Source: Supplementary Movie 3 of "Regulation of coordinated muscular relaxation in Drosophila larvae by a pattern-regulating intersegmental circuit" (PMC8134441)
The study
The authors examine Canon neurons, a class of segmentally repeated cholinergic interneurons in the ventral nerve cord of Drosophila larvae, and test what they do in crawling, using calcium imaging, optogenetics, silencing and electron-microscopy wiring maps.

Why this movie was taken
It is the gain-of-function test in intact, freely behaving third-instar larvae on an agar plate. R91C05-LexA ("Canon-LexA") drives the red-light-activated channel CsChrimson in Canon neurons. Control larvae have the same genotype but were raised without all-trans retinal (ATR-), which the channel needs; experimental larvae were raised with it (ATR+). Red light (660 nm) is given once for 5 s while the larva is crawling forward. Filmed in greyscale with a CCD camera on a stereomicroscope; the bright shape is the whole larva and no fluorescent reporter is being read. Title cards name the condition, the control card coming first; "Red light ON" marks stimulation. Playback is at real speed. No clock or scale bar is evident in the frames seen.

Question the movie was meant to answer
Does activating Canon neurons change the behaviour or body of a crawling larva, compared with a control under the same light?

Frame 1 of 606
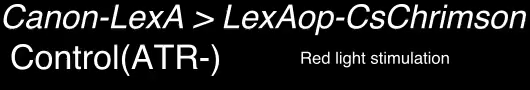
The system is the crawling circuit of a third-instar Drosophila larva. In forward crawling, motor neurons in the ventral nerve cord fire segment by segment from tail to head, so body-wall muscles contract and then relax in a travelling wave. As known from other work, premotor interneurons set the timing of this wave, and segments must relax after contracting so that the body can lengthen for the next stride. Canon neurons repeat in each segment and are cholinergic, so they probably excite their targets; their effect on muscle then depends on whether those targets are motor neurons, excitatory interneurons or inhibitory ones.

The experiment makes the Canon neurons fire together, out of their natural sequence. CsChrimson needs retinal to absorb red light and let cations in, so larvae raised without it carry the channel protein but should scarcely be depolarised. They also control for any reaction to the light itself, which larvae see poorly at 660 nm. Excess contraction, relaxation or an arrested wave would each point to a different output.

No larva is visible yet: the card announces the ATR- control, so the state of the circuit cannot be read. If the control works, the animal should keep crawling through the light.

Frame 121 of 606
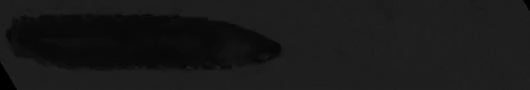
The control larva is now in view with its locomotor system at baseline: the body is straight, with the tapered head pointing into open agar and the blunt tail behind, the posture expected of a forward-crawling animal. The body is about five times as long as it is wide. That shape reflects a balance between tone in the body-wall muscles and the pressure of the body fluid they enclose, so it is a useful reference. Broad tonic contraction should shorten the animal, whereas widespread relaxation should leave it longer or slack.

No local constriction or bend stands out along the trunk, but a single view cannot show whether a wave is passing or which segments are contracting. Forward crawling is therefore not yet demonstrated here. No "Red light ON" label is present and the scene is dim, so this is probably before stimulation, with Canon neurons following only their natural activity. The ATR- prediction remains untested.

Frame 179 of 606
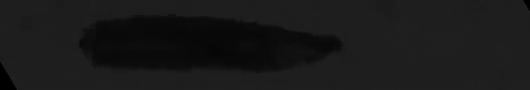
The control larva's crawling circuit is generating rhythmic forward strides, which settles the question left open in the last note. The tail is pulled forward, holds almost still, then is pulled forward again and holds once more, for a net gain of about a quarter of a body length. The head also advances in bursts, with the largest coinciding with the second tail advance, and draws back slightly between them.

Body length varies by roughly 11% and recovers after each shortening, so the muscles that shorten the animal are also relaxing in time to let it extend. The resting reference is therefore a cycling range, not one length. This stepping fits repeated tail-to-head waves of motor neuron activity, although individual segment contractions are not resolved. In forward crawling known from other work, the tail and head move nearly together early in each stride, in a piston-like phase that keeps body length almost constant (PMC9199175).

No stimulation label is visible, so this is probably still the baseline. It shows that the crawling rhythm works, but not yet that it resists the light.

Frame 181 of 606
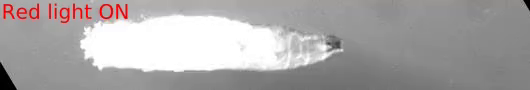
The red light has just come on, so the control's real test starts here, and the larva has not yet reacted: head, tail and body length are essentially where they were two frames ago, with no shortening, bending or slackening. This confirms that the strides described earlier were pre-stimulus baseline. The dark mouthparts, now visible at the tapered end, confirm which way the animal faces.

This stillness cannot yet be credited to missing retinal. In general, CsChrimson opens within milliseconds, but a change in body shape also needs Canon neurons to fire, their targets to respond and muscle tension to build, which probably takes longer than this interval. The larva could also simply be between advances. The useful test is whether stepping continues through the 5 s. The sudden brightness is stimulus light scattered by the body, not neural activity, and it saturates most of the trunk, so overall length and tail movement will be the more reliable readouts.

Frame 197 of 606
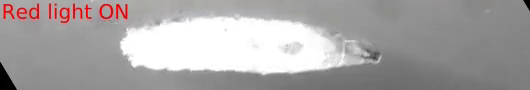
The control larva's crawling circuit keeps producing forward movement under red light, so the pause at light onset was probably just the hold between advances. The tail creeps at first, then is pulled forward faster, covering about 15% of body length. The mouth end draws back slightly, then advances by a similar total distance. Body length dips by only 3–4% and recovers, within the baseline range, so there is no sign of broad tonic contraction or slackening.

Near-matched tail and head advance fits the early, gut-coupled phase of a forward stride, probably driven by posterior muscle contraction, though the wave itself is hidden by the glare. The head tip also tilts briefly to one side, which could be ordinary probing or a mild response to light.

The stepping supports the ATR- prediction that, without retinal, the light barely drives Canon neurons. It covers only the early part of stimulation, so continued strides are still needed.

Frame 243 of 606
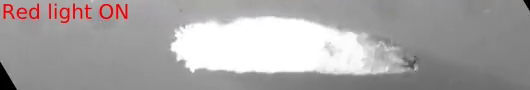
The control larva completes another full forward stride under red light and seems to begin the next, so its crawling rhythm is not arrested. First the tail holds, slipping back very slightly, while the head and front trunk draw back, as expected when a contraction wave reaches the anterior segments. Tail and head then surge forward together, the tail slows, and the head reaches farther, re-lengthening the body. Finally the head draws back again as the tail creeps forward, returning the animal to nearly the posture it had before the surge.

The tail gains about a fifth of a body length. Length varies by about 6%, well within the pre-light range, so the muscles still contract and relax in alternation, with no lasting shortening or slackness. The head's withdrawal also occurred before the light, so it is probably part of the stride rather than a light response.

This strengthens the ATR- prediction: the light and its glare alone do not visibly disrupt crawling. Whether Canon neurons are truly undriven is inferred, because their activity is not recorded.

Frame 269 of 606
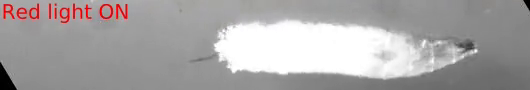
The control larva completes another stride under red light and adds a brief steering movement, so its motor circuit can still contract, relax and bend the body. The head first draws back slightly while the tail creeps, then both ends surge forward. Toward the end of the surge, the anterior segments bend to one side, and they straighten again within about ten frames, after the mouthparts have been briefly drawn in. The tail then nearly holds while the head reaches straight ahead, as expected when anterior segments relax and lengthen after the wave passes.

The tail gains about 17% of a body length. Length varies by about 10%, more than in the previous stride but within the pre-light range, and it ends extended, which argues against tonic contraction.

The bend probably reflects stronger contraction of the anterior muscles on one side. It exceeds the earlier tilt and resembles the head sweeps larvae make while exploring. A mild light response remains possible, but it does not stop crawling, so the control still behaves as the ATR- prediction requires.

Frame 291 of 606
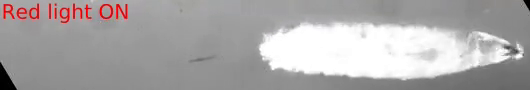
The control larva completes one more stride under red light, and here the head's part of the cycle can be followed. The mouth end first holds, then draws back as the tail creeps forward, and the folds of the anterior segments crowd together, as expected when a contraction wave reaches the front. The body is then about 6% shorter. Tail and head next surge forward together, with the head moving faster, so the anterior muscles must be relaxing enough for body-fluid pressure to re-extend the animal to its starting length.

During the surge the mouthparts sit behind a rounded rim, then project from the tip at full reach. This is probably the mouth hooks being withdrawn and then thrust out for a new grip, as known from other larval crawling.

Both ends gain about 17% of a body length, matching the previous stride. The strong sideways bend does not recur during this stride, so it is not a posture held throughout the light, although one straight stride cannot exclude intermittent steering caused by the light. Continued stepping further supports the ATR- prediction.

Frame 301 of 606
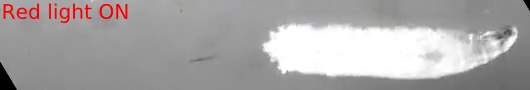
The control larva's circuit switches from striding to steering: the head turns to one side while the trunk and tail nearly hold. The mouth end first reaches slightly farther and its tip begins to deflect. It then quickly draws back, with the mouthparts retreating behind a rounded rim, and the anterior segments curve toward that side and stay curved to the end of the interval. Stronger contraction of the anterior muscles on the inside of the curve probably produces this, as in the head sweeps larvae make while exploring.

The body shortens by only about 3–4%, within the baseline range, and mostly through the head's withdrawal and curving, so there is no sign of body-wide contraction. The tail's brief hold also fits the usual gap between advances.

Sideways bending has now appeared in more than one stride, each time near the head's full reach, which fits ordinary steering between strides. A mild light response cannot be excluded in one animal, and resumed stepping still has to be seen.

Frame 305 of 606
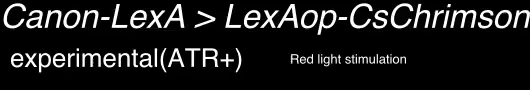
The experiment now moves to larvae whose Canon neurons should respond to the light: the card announces the ATR+ group, and no animal is visible yet. These larvae have the same genotype, but dietary retinal lets CsChrimson form a working channel, so red light should depolarise Canon neurons in many segments at once, overriding their natural sequence.

The control clip ended with the head still turned, so the resumed stepping I was waiting for cannot be confirmed. Even so, that larva completed several strides under the light, and its length stayed within about 10%, so light alone neither arrested crawling nor locked the muscles in one state.

That sets the comparison. Halted tail advances with lasting shortening would suggest Canon output drives contraction; halted advances with a longer or slack body would suggest it promotes relaxation, probably through inhibitory partners. Continued strides would suggest little effect on crawling, or weak activation.

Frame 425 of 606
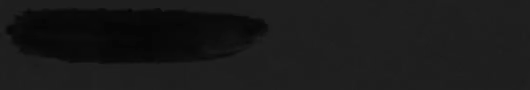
The ATR+ larva is now in view, and its body wall looks normally toned, with no sign that Canon neurons are being driven. The animal is straight and nearly five times as long as it is wide, much like the control at baseline, and its tapered end, probably the head with dark mouthparts at the tip, points into open agar. Retinal should have made its CsChrimson light-sensitive, but the scene is dim and no stimulation label is visible, so the channels are probably still mostly closed and Canon neurons are following their natural rhythm.

This matters for the comparison: retinal feeding and dim light have not left this larva visibly contracted or slack. A single posture cannot show whether it is crawling or where it is in a stride, so tail and head advances before the light are needed as its own baseline.

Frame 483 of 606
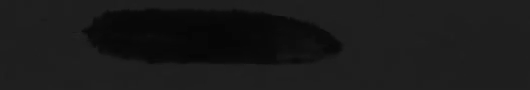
The ATR+ larva is crawling forward with a working stride rhythm, giving it the pre-light baseline the last note asked for. Tail and head surge forward together, slow almost to a stop, surge again and slow again. Each cycle carries the animal about 15% of a body length. The total, nearly 30%, is similar to the control's quarter body length over an equally long pre-light interval. Travel toward the tapered end confirms that it is the head.

The near-matched advance of both ends fits gut-coupled forward strides, probably driven by successive tail-to-head contraction waves. Body length varies by only about 4–5%, less than in the control, so segments appear to relax as readily as they contract. The head tapers during each hold and turns blunt just before an advance, as expected when the wave reaches the front, and by the end of the interval it has turned blunt again. It also steers slightly to one side without interrupting progress.

With no stimulation label visible, Canon neurons probably have only their natural activity, whatever that is in forward crawling. Retinal feeding has therefore not visibly impaired crawling, and an abrupt stop or lasting length change at light onset would be hard to blame on it.

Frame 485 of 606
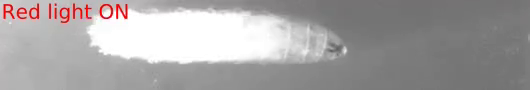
The red light has just reached the ATR+ larva, so its Canon neurons should now be starting to depolarise, but the muscles show no response yet. The body is the same length and width as two frames earlier, within measurement error. The front segments look shortened rather than extended: the head is still blunt, and the mouthparts sit just behind its rounded tip. In this larva's earlier stride that shape came immediately before an advance, so a contraction wave has probably just reached the front and the next stride is due. Head and tail have moved forward by about 2% of body length, which could be the start of that stride.

As with the control, the lack of a clear change does not show that Canon neurons have no effect. If the labelled period lasts 5 s, two frames are under a tenth of a second, enough for CsChrimson to open but probably not for muscle tension to reshape the body. The light arrived as the slow part of a stride was ending, so a brief pause alone would mean little. A missing or incomplete tail advance, or a length beyond this larva's own pre-light range, would be informative.

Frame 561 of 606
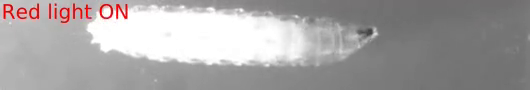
The ATR+ larva starts a stride but does not complete it, then stops crawling and lengthens, so driving Canon neurons appears to relax the body wall rather than clench it. Head and tail first surge together, but the tail gains only about 8% of body length, roughly half its usual step, and stops about 0.7 s after light onset. Instead of holding, it then slides back over about 1.7 s to where it was at light onset. The folds of the posterior segments slide back with it, by less toward the middle, while the mid-trunk stays put. The segments drawn in at the start of the stride are therefore re-lengthening in place, with no visible wave carrying the contraction forward.

With the head extended as well, the larva ends about 12% longer than at light onset and 7% longer than its longest pre-light state, and the trunk has not narrowed. Over a comparable time in the light, the control made between two and three strides.

Backward crawling would also retract the tail, but no repeated strides appear and the head does not follow, so loss of longitudinal muscle tone fits better. Cholinergic Canon neurons probably do this by exciting inhibitory premotor neurons, although neither is recorded. The head still bends to one side, then the other, and begins to straighten, so anterior muscles are not fully paralysed; Canon output may reach them less.

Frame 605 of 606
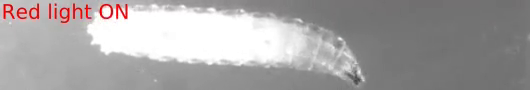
The ATR+ larva's trunk stays arrested and extended while its head segments remain active, so Canon activation seems to block propulsion rather than paralyse the whole animal. The tail does not move over an interval in which the larva would have made more than one stride before the light. Meanwhile the head quickly draws back, mouthparts retreating behind a rounded rim, shortening the body by about 12%. It then curves to one side and slowly reaches out along the bend, restoring nearly the full length along the body's curve.

Anterior muscles can therefore still contract, on one side more than the other, and relax. This strengthens the earlier suggestion that Canon output reaches them less, although head circuits could instead override it. The control also steered its head, so the bend itself is probably not Canon-specific; the missing tail advances are.

The trunk's lasting extension fits inhibition of motor neurons through Canon targets, but this remains inferred. The movie is ending with the light on, so recovery is untested, and each condition shows one larva.

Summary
In a crawling larva, motor neurons fire in sequence from tail to head, and each segment must contract and then relax to produce a stride. The movie tests what happens when red light drives Canon neurons together. The study's own calcium movies show Canon activity running front to back in fictive backward locomotion, so this drive is unnatural for a larva crawling forward. Times below assume the light lasted 5 s, or about 24 frames per second.

The control larva (ATR-) strode forward before the light (frames 121–179) and kept striding after it came on by frame 181. Its tail gained about two thirds of a body length in four strides by frame 291, about 4.5 s into the light, and its length cycled within about 11%, as before the light. It then turned its head.

The ATR+ larva also strode normally until the light came on at frame 484. It began another stride, but its tail advanced only about half the usual step and stopped by frame 501 (about 0.7 s). By frame 541 (about 2.4 s) the tail and posterior segments had slid back to where they were at light onset. By frame 561 the body was about 12% longer than at onset and 7% longer than at any time before the light. Its tail stayed still to frame 605 (about 5 s), while its head withdrew, bent and reached out again. Canon output therefore probably quiets the trunk muscles, perhaps through inhibitory partners.

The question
Yes: in this larva, activating Canon neurons stopped forward crawling and left the trunk extended, apparently relaxed. The control strode through the same light (frames 197–291), so light alone does not explain the arrest. Normal striding up to frame 483 argues against a general effect of retinal feeding. Frames 485–561 show the aborted stride, arrest and lengthening, and frames 561–605 show that the tail stayed still while the head moved.

The movie answers the behavioural question clearly for this pair, described as representative of 10 experiments per group, but the mechanism only partly. It does not record muscle tension or neural activity, and ends with the light on, so recovery is untested. A similar arrest with whole-body relaxation follows from silencing motor neurons (PMC3247229) or activating inhibitory premotor GVLI neurons (PMC4559423), which makes inhibition plausible here without showing it. Head bending occurred in both animals and is not evidence of a Canon effect.

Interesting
First, the head stays mobile while the trunk is arrested (frames 561–605). Canon output may spare the anterior segments, or head and brain circuits may override it. The dissociation is clear here, but its cause is uncertain. Muscle calcium imaging in every segment during stimulation, and light confined to particular segments, could separate these explanations.

Second, the tail slides slowly backward as the posterior segments re-lengthen, most at the tail and not at all by mid-trunk, without backward strides. Loss of longitudinal muscle tone under body-fluid pressure is the likeliest cause. Transverse muscles, which act against the longitudinal ones and share premotor circuits that inhibit the latter (PMC6572865), could also help by squeezing; the trunk does not narrow, but one view from above cannot exclude this. I am moderately confident in relaxation. Imaging both muscle groups, or comparing the extension with that produced by silencing motor neurons directly, would test it.

Third, the light arrived just as a stride was due, and the stride started but was undone (frames 485–541). Canon drive may not prevent the tail from starting to contract, or its effect may simply build over several hundred milliseconds, but no contraction was seen to travel on. This is tentative from one trial. Delivering light at different stride phases and measuring the delay to arrest would distinguish them.

